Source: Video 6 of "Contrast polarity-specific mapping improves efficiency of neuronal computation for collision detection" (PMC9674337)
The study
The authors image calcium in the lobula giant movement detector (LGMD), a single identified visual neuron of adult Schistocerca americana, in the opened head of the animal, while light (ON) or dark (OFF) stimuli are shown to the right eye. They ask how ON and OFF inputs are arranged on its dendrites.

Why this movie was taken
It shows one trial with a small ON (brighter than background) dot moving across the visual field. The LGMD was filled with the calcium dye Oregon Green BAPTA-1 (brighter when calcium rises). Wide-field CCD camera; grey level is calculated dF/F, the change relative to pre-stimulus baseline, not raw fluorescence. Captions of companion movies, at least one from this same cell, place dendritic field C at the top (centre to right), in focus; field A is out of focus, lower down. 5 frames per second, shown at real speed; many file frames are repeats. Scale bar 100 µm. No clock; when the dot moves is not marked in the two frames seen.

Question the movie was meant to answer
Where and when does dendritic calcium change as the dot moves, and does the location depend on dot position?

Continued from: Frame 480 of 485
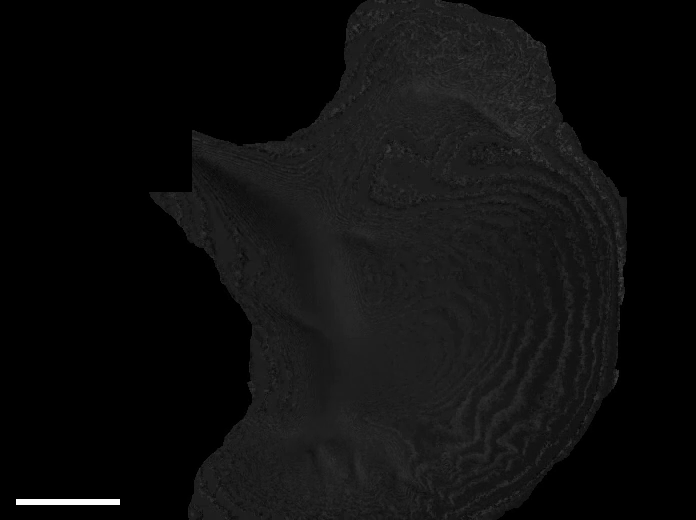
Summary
The LGMD is one neuron that pools visual signals from across an eye. Synaptic excitation depolarizes its dendrites and raises their calcium, which the dye reports. Times are frame numbers; each camera image fills six file frames (0.2 s).

Calcium stayed near baseline through frame 72, when the dot's marker first shows. By frame 78 about five patches lit up together along field C's distal arc. They strengthened together, the balance tilted toward field A, and a sixth site became distinct by frame 114. All sites peaked between frames 132 and 150, then fell although the dot was still moving. A thick process on the concave side, probably the trunk toward the spike initiation zone, rose and fell with field C.

In field A, a weaker, defocused rise began at the lower edge at about the same time as field C's (frames 78–84). It then travelled: its front moved up the convex side by about 65 µm per second between frames 132 and 234, and more slowly and weakly until about frame 276. The dot reached the end of its path near frame 306 and its last sliver disappeared at frame 342, with no visible new rise. By frame 480 the neuron was essentially at rest, probably because pumps had removed the calcium.

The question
The movie answers this, with a different answer for each field. In field C, location hardly depends on dot position: the five main patches reach half-maximum within about 10 frames (0.3 s) of one another, the sixth about 0.4 s later, and all peak together. This favours broadly converging ON input. The tilt leaves room for coarse order, but a companion raw-fluorescence trial from the same cell shows no clear lag toward field A.

In field A, location does shift with the dot: successive stretches of the margin reach half-maximum in order from about frame 93 to 214. The companion dark-dot trial from this cell sweeps the same crescent in the same direction, several times more strongly, so drift is unlikely and mapped ON input is probable, matching field A's known map (PMC5947989). Defocus hides the branches. One dot path in one direction cannot say why field C declines early, and calcium cannot show where inhibition acts.

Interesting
1. Field C loses calcium in mid-path while field A's response still moves on (frames 168–276). Field C's ON inputs may adapt, or inhibition may grow there. I am confident of the difference, not of its cause. Starting the dot at mid-path would test adaptation against position; picrotoxin, which blocks GABA-gated chloride channels, would test for inhibition.

2. Field C's calcium rises in discrete patches about 30–45 µm apart, with the sixth only about 20 µm from the fifth; they later merge (frames 102–180). Aligned with the companion raw movie, they fall among the fine outer branches. They could be separate branches or clusters of ON synapses. The patches are clear, but wide-field blur makes their identity uncertain. Two-photon imaging during flashes at single positions, with nicotinic receptors then blocked by mecamylamine, could resolve them and test synaptic entry.

3. Field C's base and the probable trunk brighten with the arc (frames 90–150). Voltage-gated calcium channels could open as depolarization spreads: low-threshold ones are placed near the spike initiation zone (PMC5947989), whereas field A's calcium is reported to enter only through nicotinic receptors (PMC5997271). I am fairly confident of the trunk's rise, which recurs in the companion trial. My confidence in the base is low: no focused branch lies there in the raw companion, and scattered light over a dim baseline can look large in dF/F. Injecting current without a visual stimulus would show whether depolarization alone reproduces either.

